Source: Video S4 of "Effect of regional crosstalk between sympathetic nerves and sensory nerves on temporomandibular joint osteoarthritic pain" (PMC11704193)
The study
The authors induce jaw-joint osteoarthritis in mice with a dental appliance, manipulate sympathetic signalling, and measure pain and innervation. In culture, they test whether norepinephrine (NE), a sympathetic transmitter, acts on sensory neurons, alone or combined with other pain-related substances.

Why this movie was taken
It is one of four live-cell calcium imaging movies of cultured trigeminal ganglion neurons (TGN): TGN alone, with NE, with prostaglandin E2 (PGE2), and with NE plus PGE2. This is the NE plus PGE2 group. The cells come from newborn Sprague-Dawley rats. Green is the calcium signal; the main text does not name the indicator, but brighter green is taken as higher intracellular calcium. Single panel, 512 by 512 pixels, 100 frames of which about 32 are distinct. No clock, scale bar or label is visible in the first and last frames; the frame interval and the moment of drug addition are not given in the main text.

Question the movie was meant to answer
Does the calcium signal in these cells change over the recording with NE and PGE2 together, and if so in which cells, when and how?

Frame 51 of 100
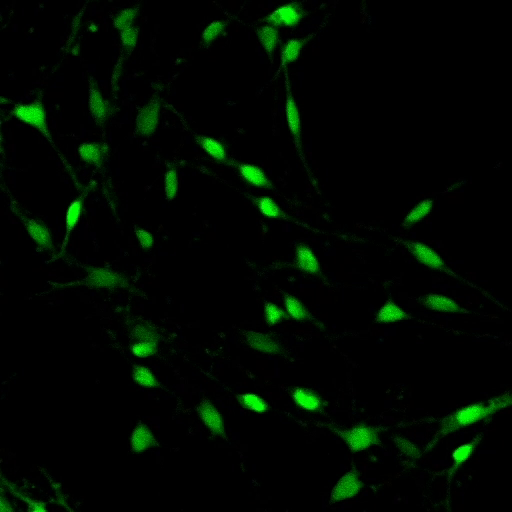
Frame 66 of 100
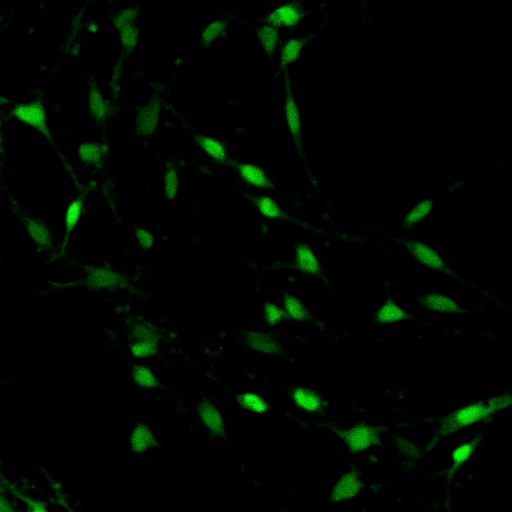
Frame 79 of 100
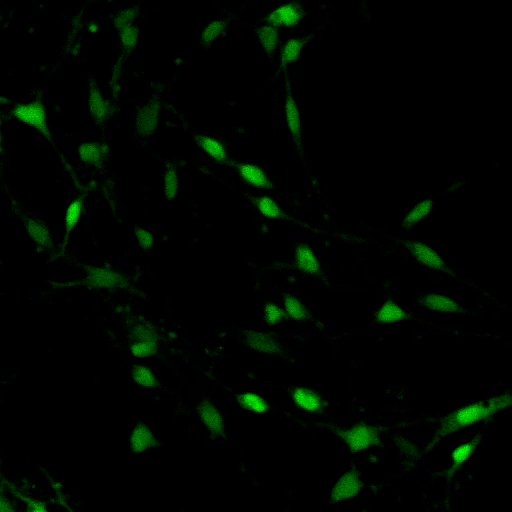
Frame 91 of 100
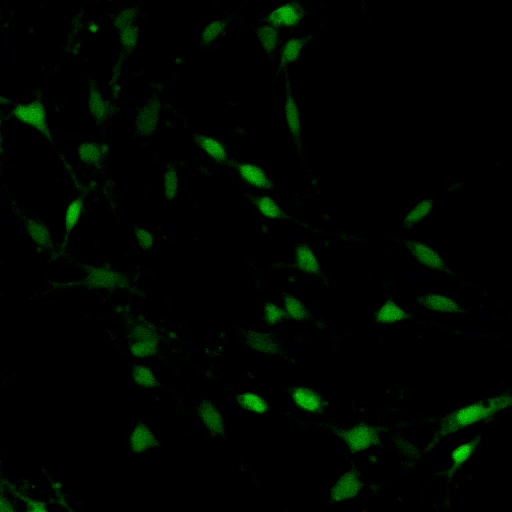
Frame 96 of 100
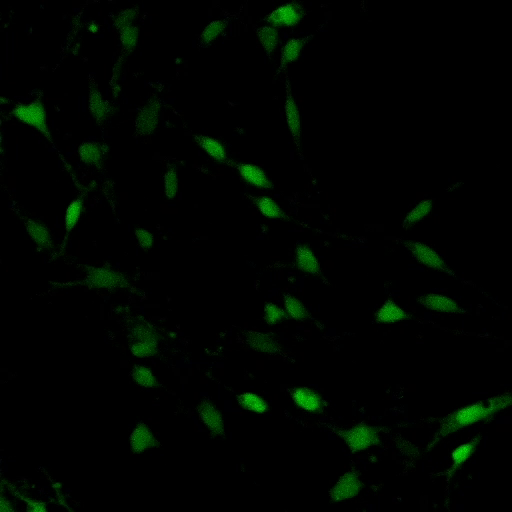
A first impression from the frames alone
Round bodies emerge and hold their signal while the cells dim. Frames: small rounded spots at these fixed places are absent or barely visible at frame 38, become clear by about frames 47 to 58, and persist to the end although neighbouring somata fall throughout. Processes merely revealed by the calcium rise should be clearest at frame 26 and then fade. Inference: new structures may form here, such as blebs, swollen process ends or vesicles that trap dye. Settling debris is an alternative.

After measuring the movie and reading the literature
Small round bodies light up after cells fire
In one movie of jaw-nerve ganglion cells given norepinephrine plus PGE2, at least 17 small round bodies light up at fixed places between cells that are already dimming after a calcium surge; whether the bodies are newly formed or were there in the dark all along cannot be told from a calcium dye.

When one trigeminal ganglion culture receives norepinephrine plus PGE2, its cells flare with calcium and then dim. The first reader noticed round bodies that appear afterwards. They are there, but what they are is untested: there is no membrane dye, bright field, z-stack, vehicle control or second movie of this group.

The movie has 20 true time points. The 37 measured somata peak at the sixth and fall from 170 to 64. Both named bodies are almost dark at that peak, climb over several time points and then stay high (seen). Across the field, 25 isolated round bodies do the same, 21 of them dark at the peak, with half-rise between time points 7.7 and 11.4. The strictest detector keeps 17. 'Hold their signal' fits only 11 of 25; 14 fade.

Revealed processes do not explain them, since those would be brightest at the peak. Soma edges, neurite sharpness and registration are steady, although a static cluster brightens about 30% and onset tends later toward one side (p=0.07), so a small focus shift is not strictly excluded. The strict detector finds none in the untreated, NE-only and PGE2-only movies, 0 of 3, while recovering 30 of 30 synthetic spots in each. PGE2 alone lights processes instead. Because each condition is one movie and this calcium rise is the largest, drug specificity is not shown.

The bodies lie modestly nearer to cell structures than chance (p=0.014), which favours cell-derived bodies over debris sinking into focus. Against new formation, their width, roughly 1.7 um by the figure's scale bar, does not measurably grow as they brighten, and a body present from the start brightens and plateaus too. Nor do they cluster around faster-dimming cells. I therefore put late filling of existing bodies slightly ahead of newly formed bulges.

The source paper does not report them in the passages or Methods I read, and Fig. 12 stops at 40 S, apparently before they appear. The nearest known result opened is retraction-fibre bulges that form within tens of seconds in hypotonic medium and vanish in minutes; calcium-rich spheroids in injured sympathetic axons are slower. The tempo match assumes about 20 s per time point, inferred from Fig. 12. What is left as new is the setting, in one movie.

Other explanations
1. Pre-existing dark blebs, varicosities or fragments filling late, nothing new formed: about 45% (counted inside the best reading). For: constant width; the body at x93,y28. Against: none seen with PGE2 alone, although its calcium rise was smaller (frame mean 5.8 vs 13.4).
2. Debris or dye aggregates settling after addition: about 12%. For: round; gradual brightening would also follow vertical sinking into focus. Against: little lateral movement, modestly nearer cells than chance.
3. Focus change: about 5%. Against: soma edges, neurite sharpness, registration constant. For: static cluster +30% and soma area +10%; onset tends later with x (rho=0.37, p=0.07), not firmly excluded.
4. Processes revealed by calcium: rejected for the 21 of 25 bodies dark at the peak; possible for the other 4 and for many of the loose 49. It explains the spots in PGE2 alone.
5. Saturation, compression, repeated frames: rejected as cause; bodies are unsaturated and persist over many independent blocks.
6. Shedding from faster-dimming cells: not supported.
Remaining about 3%: other.

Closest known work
Nearest, opened: PMC11900186: hypotonic medium makes micron-scale bulges on retraction fibres over tens of seconds, gone after 3-5 min. Same: size and, if a block is about 20 s, tempo and partial fading. Differs: L929 fibroblasts, membrane dye, osmotic trigger, fibres visible.
PMC7508847 (opened): Fluo-4-loaded neonatal sympathetic axons form calcium-rich spheroids after injury, 20-90 min. Same: dye, round bodies with calcium. Differs: axotomy, on visible axons, slower, growth measured.
PMC11473597 (opened): migrasomes about 0.5-3 um, normally formed over hours; calcium/synaptotagmin-1 needed. Its source PMC11035859 could not be opened.
PMC8612704 (opened): sensory axons, late Fluo-4 influx then swellings, hours after axotomy.
PMC7886671 (opened): rapid, partly reversible axonal varicosities from mechanical stress in CNS neurons.
PMC5583981 (opened): calcium-related axonal spheroids in frataxin-deficient sensory neurons, chronic.
Left as new: only the setting, i.e. late-lighting round bodies between cells after a drug-linked calcium surge in one trigeminal culture. No report of it in the 10 searches that returned results.

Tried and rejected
The loose detector also counted calcium-revealed processes (25 in PGE2 alone, 5 in TGN, 4 in NE; 49 here), so roundness and dark-at-peak criteria were added and checked by spike-in. Tested as explanations: lateral drift, focus change, coupling to soma dimming, onset gradient (x rho=0.37 p=0.07; y rho=0.23 p=0.27). None explains the bodies, though a small axial shift stays open. Neurite CV was not relied on. A check (search) was refused at the limit; a check could not open PMC11035859.

